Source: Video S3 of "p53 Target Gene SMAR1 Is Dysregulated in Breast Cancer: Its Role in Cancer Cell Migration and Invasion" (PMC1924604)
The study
The authors examine how expression of SMAR1, a nuclear matrix attachment region binding protein, is controlled, and test what changing its level does to the migration and invasion of cultured tumour cells.

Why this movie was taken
It is one of three time-lapse movies of a wound-healing assay in B16F1 mouse melanoma cells: control cells, cells stably expressing SMAR1, and, here, cells treated with siRNA against SMAR1 to lower its level. An artificial wound (for the study's wound assays, made with a 10 µl pipette tip) leaves a cell-free gap in a confluent monolayer, and the cells are filmed in serum-containing medium at 37°C and 5% CO2. Single panel, phase contrast, 10× objective; there is no fluorescent marker. Images were taken every 2 min over 10 h according to the methods, but no clock is printed and it is unsure whether the file covers the whole period. The red bar at the top is unlabelled; the bar in the paper's matching figure is 50 µm.

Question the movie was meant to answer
How do B16F1 cells treated with SMAR1 siRNA move around a wound, and what happens to the gap over time?

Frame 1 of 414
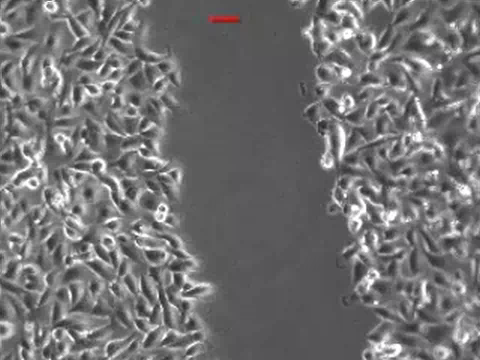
B16F1 melanoma cells are mesenchymal-like tumour cells that crawl by pushing out actin-rich protrusions, gripping the substrate through integrins and contracting the rear with myosin. Their cell–cell junctions are generally weaker than those of epithelial sheets, so a scratch mainly removes neighbours that blocked movement and gives border cells free substrate. Serum supplies growth and motility signals, and also lets cells divide, so closure can combine migration with crowding from behind. SMAR1 acts in the nucleus: it binds matrix attachment regions and, in other work, recruits repressors that silence target genes. Lowering it should therefore affect motility indirectly, through altered gene expression. This movie tests how the knockdown cells use the gap; any difference in speed needs the control movie.

The wound now looks fresh and unfilled. Two dense banks of spindle-shaped and polygonal cells face a lane essentially free of cells, roughly 200 µm or more wide if the bar is 50 µm. Few border cells show broad protrusions, though some on one bank already taper into the gap. The opposite border is more ragged, with rounded, refractile cells that are probably scrape-damaged or loosely attached. A bright doublet near the smoother edge may be a cell finishing division.

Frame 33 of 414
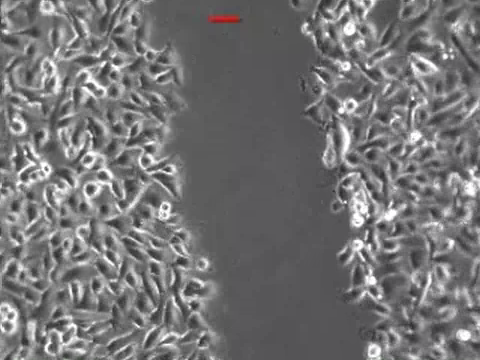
The knockdown cells already begin to close the gap, almost entirely from one side. The smoother border creeps forward unevenly behind small lamella-like fringes, by roughly 10 µm on average (if the bar is 50 µm), while the ragged border has barely advanced. Repair, adhesion and repolarisation of scraped cells probably hold the ragged side back. The file holds each picture for three frames, so this is only the eleventh picture and elapsed minutes are uncertain.

Motility is not confined to the front. Spindle cells behind both edges change shape and swap neighbours, and a long process reaching toward the ragged border shortens and disappears. Those movements are mostly undirected, as expected of loosely coupled cells.

Division probably contributes too: far behind the smoother edge, a large rounded cell elongates and becomes a cluster of rounded cells. A border cell has also rounded up, through mitosis or retraction. The earlier doublet has stayed rounded throughout, so it is less likely to be simply finishing division; loosely attached or dying cells are possible.

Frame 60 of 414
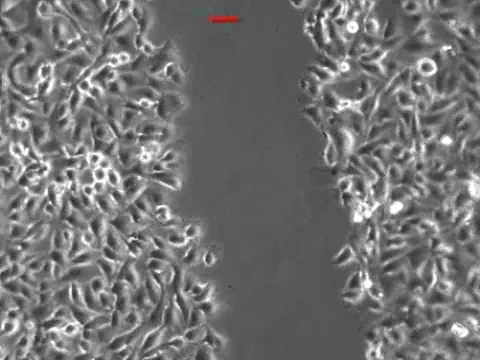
The knockdown cells keep closing the gap slowly, by about 8 µm on average in this interval (if the bar is 50 µm), and divide visibly inside the banks. Several rounded cells become pairs, two deep in the smoother bank and one near the ragged edge, as expected when mitotic cells loosen their adhesions, round up and complete cytokinesis. A large elongated cell in the ragged bank has rounded up, probably entering mitosis. These daughters add crowding behind the border, but dividing cells briefly stop crawling.

The front gains ground locally. Along the more advanced half of the smoother border, cells extend thin fringes, probably through Rac/Arp2/3-driven actin assembly. The previously rounded border cell becomes only slightly oval behind a faint fringe, so its adhesion is recovering at most partly. On the ragged side, cells mostly rearrange in place, and a small rounded cell at the edge disappears, through detachment or merging with neighbours.

The persistent doublet becomes a less refractile, broader body, making recovery or late post-mitotic spreading more plausible than my earlier suggestion of death.

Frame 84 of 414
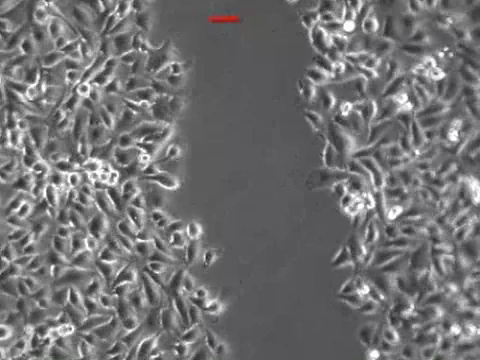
The knockdown cells divide conspicuously in this interval while the gap narrows only a little. In the ragged bank, the large rounded cell seen earlier did enter division: its outline turns triangular, and within about three frames it separates into three rounded bodies. This suggests a tripolar mitosis, in which a probably polyploid cell with an extra spindle pole cleaves more than two ways, as is common in tumour lines; the resulting daughters are often aneuploid. A neighbour rounds up and splits into two over about 15 frames. A very refractile body deeper in does not divide: another cell shifts against it, which only makes it look double.

Invasion is beginning at individual sites. One ragged-border cell spreads a broad, thin lamella into the gap, probably by Rac/Arp2/3-driven actin assembly, but its body has barely followed. On the smoother side, a border cell rounds up while others reshape their fringes, and the front gains little net ground. Protrusion alone is therefore not yet becoming sustained crawling.

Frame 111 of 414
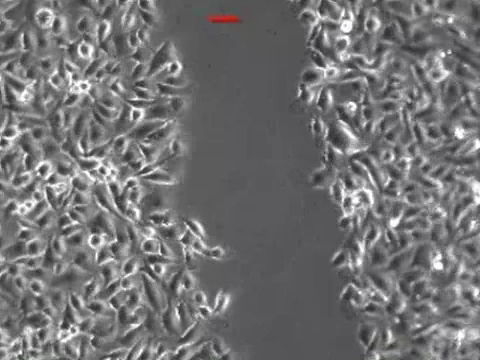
The knockdown cells are now converting protrusion into crawling at a few sites, while much of both fronts advances only slowly. On the ragged border, the cell with the broad lamella draws its thin front back by roughly 10 µm as its body moves forward by a similar distance (if the bar is 50 µm), so the body now sits at the gap. This is probably rear detachment and myosin II contraction completing a crawling step, with part of the lamella given up. Along the advanced half of the smoother border, a rounded cell elongates and several cells string out behind a leader reaching into the gap. Their loose chain suggests individual crawling with limited contact rather than a cohesive sheet.

Division continues to feed the banks: several cells round up deep in the smoother bank, and one rounded cell there becomes a doublet. The earlier rounded cluster nearby has largely flattened, consistent with daughters re-adhering. A large, spread cell behind the ragged edge thickens and becomes more refractile late on, through contraction or possibly mitotic entry.

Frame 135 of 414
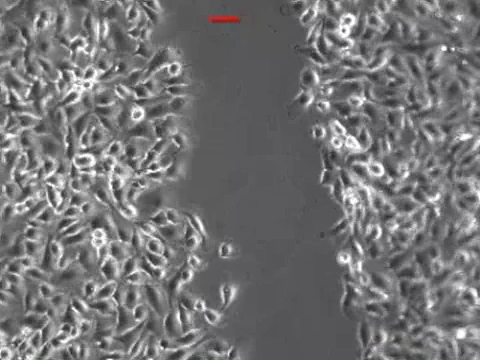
The knockdown cells are now beginning to disperse individually into the gap, which has narrowed by about 15% on average since the start. On the smoother side, the leader loses contact with its chain and becomes a compact, isolated cell just beyond it, supporting weak cell–cell adhesion. Having rounded up after separating, it gains little further ground; it is probably re-establishing adhesion and polarity, or possibly entering mitosis. A nearby tapered cell also moves slightly outward, trailing a thin tail.

The large cell behind the ragged border did enter mitosis, resolving my earlier uncertainty: it becomes compact and triangular, then, between one picture and the next, at least three rounded bodies. This is probably a second tripolar division, suggesting that aneuploidy keeps arising here. Rounded cells deep in the smoother bank and high in the ragged bank also become doublets. Proliferation thus accompanies a slow, uneven closure.

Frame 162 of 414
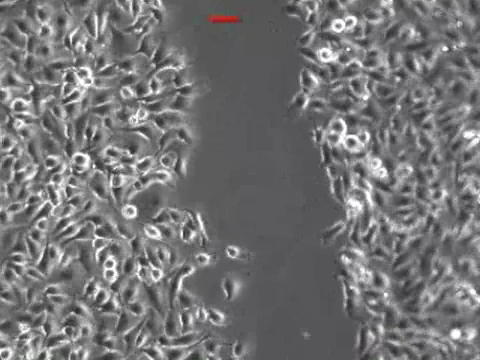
The knockdown cells are recovering crawling polarity individually, and the gap is now about a fifth narrower than at the start. The isolated former leader extends a thin process into open substrate, and its body shifts outward by roughly 10 µm (if the bar is 50 µm). It was therefore probably repolarising, which weakens my mitosis suggestion. The neighbouring tapered cell broadens and draws in its tail without clear net advance, as expected if contractility releases the rear before a directed front is established.

Division still cycles cells through loss and recovery of adhesion. Several rounded cells in both banks become doublets, while one earlier doublet deep in the smoother bank flattens within about 20 frames; an elongated cell near that edge rounds up, probably entering mitosis. Behind the ragged border, the suspected multipolar daughters enlarge but stay refractile and pressed together, so slow spreading or incomplete cytokinesis are both possible.

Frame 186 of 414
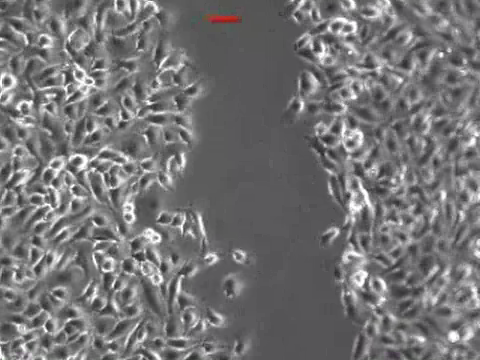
The knockdown cells are still cycling through division and re-adhesion while closure stays slow. Two rounded cells near the indented part of the smoother border become doublets, while older doublets in both banks flatten. High in the ragged bank, one cell divides and its daughters begin spreading within about 20 frames, as integrin adhesions re-form.

The suspected multipolar daughters diverge. Those nearest the gap spread into the ragged border, which bulges slightly outward there, so division can add cells directly to the front. The other bodies stay rounded and now look like one large, partitioned mass, making incomplete or regressing cytokinesis more plausible, though overlap could look the same.

Individual crawling remains slow: the former leader gains roughly another 10 µm (if the bar is 50 µm), and a small cell behind it also moves outward. Opposite, an elongated border cell shortens from its rear and appears to separate from its bank, probably through myosin-driven retraction, again consistent with weak cell–cell adhesion.

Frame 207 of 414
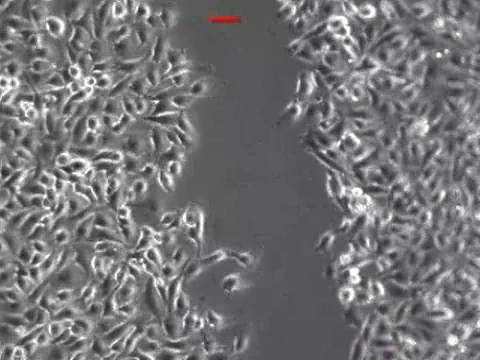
The knockdown cells are again turning spreading into directed crawling at a few sites, and the gap narrows by roughly 10 µm on average in this interval. Beyond the smoother border, two compact cells elongate in the same direction and touch end to end, the front one gaining roughly 10 µm (if the bar is 50 µm). Renewed integrin adhesion and actin protrusion probably drive this, and their contact looks transient, as in loose streaming. A nearby isolated cell keeps a fringe toward the gap but hardly moves. Opposite, the detached cell re-elongates and a few upper border cells extend tapered processes outward, yet most of the lane stays open.

Mitosis now removes crawlers from the ragged front itself: one border cell becomes a doublet and a neighbour rounds up. Just behind, an elongated cell retracts its long process and becomes a lobed cluster, through multipolar division or blebbing. The earlier partitioned mass flattens into one angular body, favouring failed cytokinesis, while older doublets in the smoother bank re-spread.

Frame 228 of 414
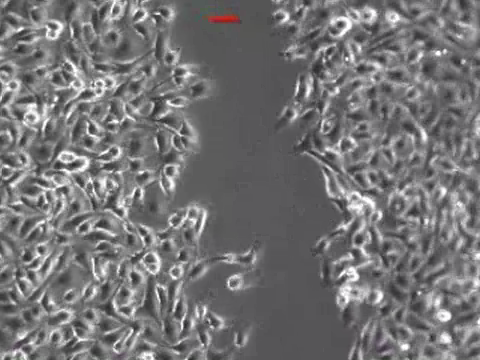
The knockdown cells appear to pull against contacts and one another while they advance. Beyond the smoother border, the leading cell fans out and turns its front sideways while the cell behind stretches into a thin link. Their contact has lasted more than 20 frames, so my "transient" reading now looks wrong. Tension across it may limit their advance. The nearby isolated cell keeps a fringe but rounds up, gaining little ground. Opposite, the detached cell rejoins its bank through elongated processes, so separation here is reversible.

Division continues: the rounded cell at the ragged front becomes lobed, apparently dividing, and one high in the smoother bank becomes a doublet. Deep in the ragged bank, an elongated cell rounds up. The lobed cluster behind that border loses its distinct sphere and partly flattens, consistent with re-spreading, but its origin remains unresolved. The gap stays open, though now more than a quarter narrower on average than at the start.

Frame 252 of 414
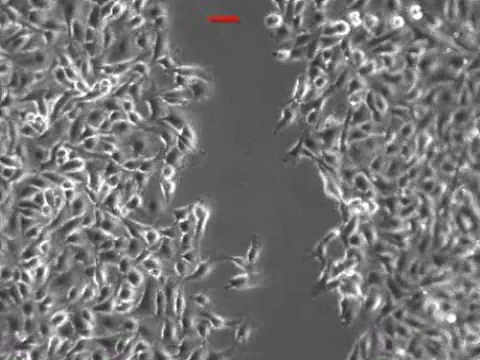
The knockdown cells regain spread shapes while the gap narrows by about another 10 µm on average (if the bar is 50 µm). Beyond the smoother border, the rounded isolated cell flattens within about 20 frames and widens its fringe toward the gap, so its rounding was reversible and did not lead to division; integrin adhesion and Rac-driven actin assembly have probably recovered. It now lies against the neighbouring pair. The leader of that pair stands nearly parallel to the wound edge while its follower remains linked to the bank. This fits tension or contact redirecting protrusion, though lost polarity would look similar.

In the lower ragged border, the lobed cells flatten and one elongates along the edge, consistent with daughters re-adhering. Higher up, two border cells become round and refractile, probably entering mitosis or retracting. Behind them, two rounded cells become doublets within about the last six frames, and another divides deeper down. Proliferation remains brisk, yet the lane stays open.

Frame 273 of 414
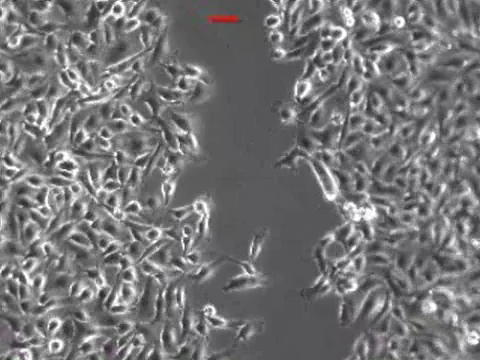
The knockdown cells now gain ground from both sides at one level of the wound, while the rest of the lane stays wide. Low on the ragged border, a cell pushes a thin protrusion outward by roughly 10–20 µm (if the bar is 50 µm). Opposite, the flattened isolated cell stretches into a spindle aimed across the gap, so it has probably regained front–rear polarity. The pair beside it advances slightly but keeps its thin link to the bank.

Midway along the ragged border, an elongated cell lets go of a refractile cluster and draws in its rear as a smooth, rounded end, probably through myosin II contraction, while its forked front holds. That cluster contracts into bright lobes, making blebbing, perhaps from stress or death, as plausible as division.

Higher up, a refractile cell becomes two, and a rounded border cell appears to have divided, supporting mitosis there. A doublet deeper in flattens, while a cell near the lower smoother edge rounds up.

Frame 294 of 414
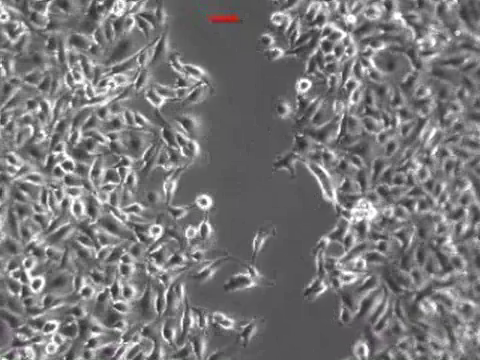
The knockdown cells now lose crawlers from both fronts as border cells round up, yet the gap still narrows by about 8 µm on average (if the bar is 50 µm). On the smoother border, a cell with a fringe draws into a bright sphere within about ten frames, and a neighbour follows late on. They are probably entering mitosis, though retraction remains possible. A cell low on the ragged border also rounds up. Far behind the smoother edge, a rounded cell does divide into two.

In the gap, the upright leader of the original pair gains roughly 10 µm behind a fanned-out front, trailing a thin tail to its follower. That follower, still tethered to the bank, has its body against the front of the flattened cell, and a thin new process reaches into the gap from their junction; either could own it. Opposite, the low ragged-border protrusion partly withdraws without carrying its cell forward.

Midway along that border, the elongated cell's blunt rear tapers back to the refractile cluster, so its release was reversible. The cluster stays multilobed, which favours blebbing or death over division. Higher up, two small rounded cells shift outward by about one radius, adding little closure.

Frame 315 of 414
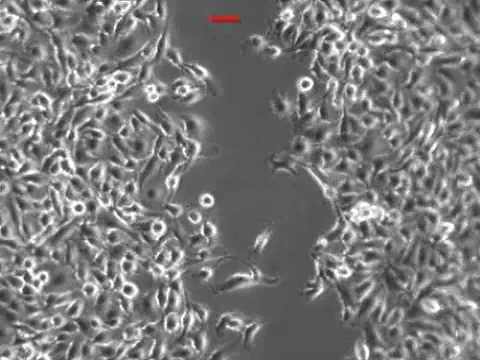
The knockdown cells keep trading crawling for division while the gap goes on narrowing slowly. Near the upper smoother border, a polygonal cell rounds up, stays spherical for some ten frames, then splits into two rounded bodies with a third, dimmer one alongside, so this rounding was mitotic. Its neighbour also rounds up and looks lobed by the end. Another cell deeper in rounds up too. The bright sphere lower on that border has not divided, leaving slow mitosis, arrest or poor adhesion possible.

In the gap, the upright former leader pulls its tail off its follower and shortens while its front holds, consistent with myosin II-driven rear release. The process from the follower and the flattened cell thickens and gains roughly 10 µm (if the bar is 50 µm), yet the follower's thin tether to the bank persists, so tension may still restrain it. High on the ragged side, one small rounded cell moves outward by 10–15 µm.

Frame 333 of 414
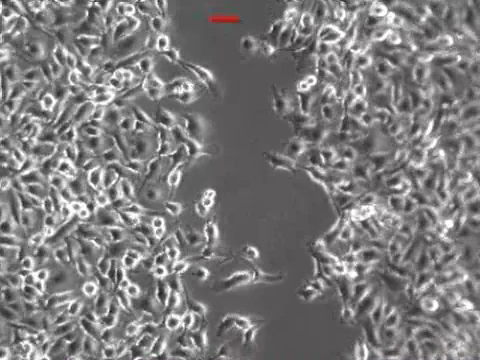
Mitosis now resolves at both fronts, while one advanced crawler loses ground. The bright sphere on the lower smoother border elongates and becomes a doublet, so it was in mitosis, not arrested or poorly attached as I had allowed. It stayed round for more than 30 frames against about ten for the upper-border cell, possibly a slower spindle checkpoint. A sphere on the upper ragged edge, also round for about 30 frames, becomes two, as do at least two cells deeper in the smoother bank. The upper-border daughters show three compartments within one outline, then flatten into a single angular patch. This resembles a tripolar division with regressing cytokinesis, though re-spread daughters lying edge to edge could look the same.

In the gap, the upright cell rounds up within three frames as its front collapses by roughly 20 µm, and its body then slides back by about 15 µm (if the bar is 50 µm). Such fast collapse suggests its front adhesions failed under myosin II tension; mitotic entry is less certain. The tethered cell gains little.

Opposite, a star-shaped border cell becomes a spindle aimed into the gap, and the small rounded cell above moves outward by 10–15 µm.

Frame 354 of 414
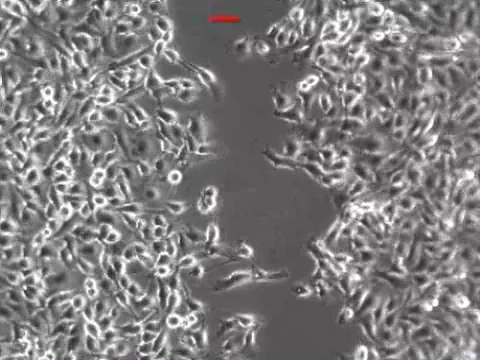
The knockdown cells recover ground by re-adhering and now nearly bridge the gap at one low level, while division keeps taking other crawlers out of action. The recoiled cell partly flattens with an angular fringe and does not divide, so adhesion failure now looks more likely than mitotic entry. Below it, the process ahead of the flattened cell gains nearly 10 µm (if the bar is 50 µm). It now looks like the front of the tethered cell, which is becoming distinct from the flattened cell behind it. The facing ragged-border cell shifts outward and loosens from its neighbour. Elsewhere the lane stays wide.

Just behind the smoother border, an elongated cell rounds within about ten frames and stays spherical, with thin fibres still reaching the substrate. These are probably retraction fibres, which can guide daughters' re-spreading, so mitosis is likely. Deeper in, two rounded cells become doublets and another starts to constrict late on. The lower-border daughters become lobed and begin to spread, whereas the upper ragged-border doublet stays rounded. Above it, the outermost small cell flattens with a ragged fringe, probably moving on to adhesive crawling.

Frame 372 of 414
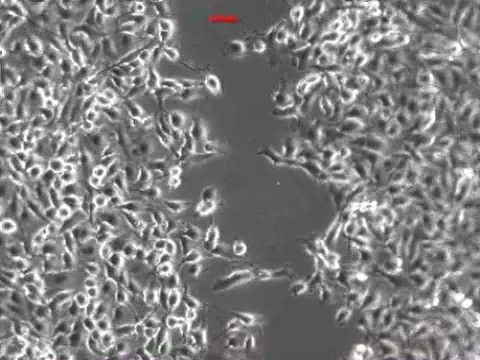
The knockdown cells come close to bridging the gap at the low level, but rounding again removes leading crawlers, so bridging stays local. The front cell's thin tether to the bank disappears, and its body becomes a separate small spindle lying end to end ahead of the flattened cell. Losing that tail probably relieves the tension that held it back. Its thin front extends until it almost meets the opposing ragged-border cell, which flattens and shifts slightly toward it; firm contact is not clear.

The sphere with retraction fibres just behind the smoother border splits within about three frames, confirming mitosis, and its daughters stay rounded. Both older border doublets now re-spread, including the upper ragged-border pair, as expected when integrin adhesions re-form. A sphere at the bottom of that border becomes lobed, probably dividing.

Higher on the smoother border, an elongated leader contracts into a bright oval, leaving thin fibres along its former tail: mitotic entry or myosin-driven retraction. The recoiled cell in the gap also rounds up again, so my preference for adhesion failure over mitosis is now less secure. The outermost small cell opposite moves outward by roughly 10 µm (if the bar is 50 µm) but loses its fringe, so adhesive crawling was not sustained.

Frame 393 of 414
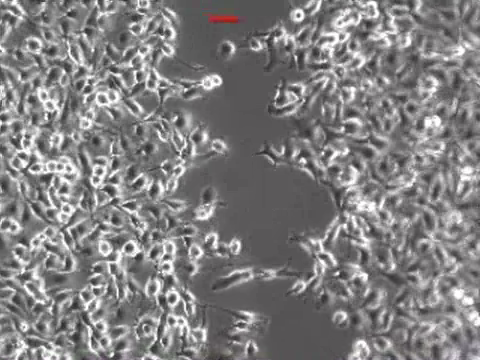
The knockdown cells now appear to bridge the gap at the low level, with two cells end to end, while mitosis keeps halting crawlers elsewhere. The front cell extends its thin process by roughly 15–20 µm (if the bar is 50 µm) until it meets the facing ragged-border cells, and the flattened cell lies directly behind it. Its body hardly follows, so this is a protrusion-led bridge; adhesion between the cells cannot be judged.

The bright oval on the upper smoother border stays round for most of the interval, then elongates and splits, so it was mitotic, not simply retracting. Several cells deep in that bank become doublets, as does one far back in the ragged bank. The earlier daughters behind the smoother border elongate and re-spread.

A mid-border leader and a low ragged-border cell now round up. The recoiled cell shifts back by 5–10 µm without dividing, leaving its rounding unresolved. Opposite, the outermost small cell moves outward by 10–15 µm while still rounded, whereas cells behind it spread thin lamellae, probably through actin-driven protrusion.

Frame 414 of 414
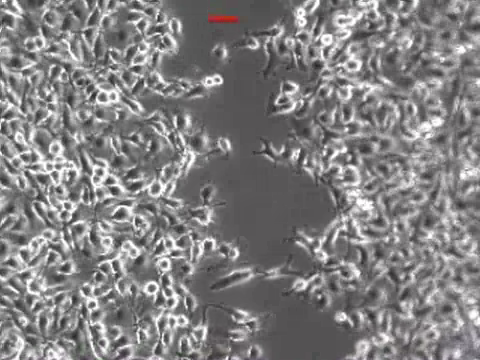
The knockdown cells end the movie with one narrow bridge and a gap averaging less than half its starting width. The bridge is two cells end to end: the front one keeps its thin contact with the ragged border while its body follows slightly, and a second process branching from its front lengthens. The bridge therefore persists, but no sheet forms behind it.

Other crawlers re-spread. The mid-border leader that had rounded up elongates and gains roughly 10 µm (if the bar is 50 µm) without dividing, so that rounding was probably contractile. Opposite, the outermost small cell advances similarly and regains an angular outline, suggesting renewed adhesion. A long process on the upper smoother border vanishes within a few frames, consistent with adhesion release and myosin II-driven retraction.

Division continues: a sphere high in the ragged bank becomes a doublet, as does one deep in the smoother bank. The upper smoother-border daughters remain rounded. The recoiled cell becomes lobed or angular, leaving its fate unresolved.

Overall, division is frequent and crawling individual and often reversible, yet both borders have advanced by 50–60 µm on average; whether SMAR1 loss changes this needs the control movie.

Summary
B16F1 melanoma cells close a wound by protruding, gripping the substrate and retracting their rears, mostly as loosely coupled individuals, while division adds cells behind the fronts. Closure of the SMAR1-siRNA wound is slow but steady, with no clear lag: the gap averages about 236 µm at frame 1, 201 at frame 135, 168 at frame 228, 136 at frame 333 and 111 at frame 414 (if the bar is 50 µm). The smoother border moves first; by the end both have advanced, by about 53 and 63 µm. From frames 84–135, border cells spread lamellae, pulled their bodies forward and sometimes broke free. By frame 228, tapered cells and loose chains projected from both banks. Later, crawlers repeatedly rounded, recoiled or divided, then re-spread. A bridge of two cells end to end formed around frame 393, after the front cell lost its tether to the bank (about frames 357–369).

Closure is very uneven: at the end the gap is crossed low down, about 30 µm wide midway and 80–90 µm higher up, but about 200 µm wide at one bay. The file holds 138 different pictures, each shown for about three frames. That is about 4.6 h at 2 min per picture, or about 4.3 min per picture if it spans 10 h, so frame numbers are safer than hours.

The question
The movie shows clearly how these cells behave: individually or in loose streams, with reversible contacts, protrusions and rounding (frames 135, 228 and 333). The gap loses about 53% of its mean width, from both sides. In the companion movies over the same number of pictures, the control gap falls from about 289 to 161 µm (44%), and the SMAR1-expressing gap hardly changes (about 363 to 361 µm). The knockdown therefore closes more in proportion but no more in distance (about 125 against 128 µm), because its wound started narrower. The contrast with SMAR1 overexpression is large; a faster knockdown is not shown by this pair. In breast cancer cells, other work found that SMAR1 expression inhibits scratch closure [PMC5520925]. Each condition is one field, with different starting gaps and an uncertain time base. Replicate wounds of equal width, a non-targeting siRNA, confirmed knockdown and a division block would be needed.

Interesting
1. Two large cells in the ragged bank turned triangular and became three or more bodies (frames 60–84 and 129–135). Part of the second later flattened into one angular body by frame 207. A cell on the upper smoother border showed three compartments and then one flat outline (frames 312–336). This could mean tripolar mitosis, sometimes with failed cytokinesis. Fairly sure of the three-way splits, less of the failures; B16F1 aneuploidy may explain them without SMAR1. Test with histone–GFP and centrosome labels in control and knockdown cells.

2. Border cells stayed round for very different times before dividing, from about 10–15 frames to nearly 40 (frames 282–393), with others between. Spindle-checkpoint delay is possible, but at about 4 min per picture even the longest would last under an hour, so ordinary variation may be enough. Test by timing many mitoses with labelled chromosomes, with and without checkpoint inhibition.

3. The ragged border hardly advanced beside a persistent refractile cluster, leaving a concave bay while the border above and below advanced (frames 228–414). Damaged cells or tension along the edge may pin it. The bay is clear, the cause uncertain. Test with a death dye, laser cutting of the edge or cluster removal.

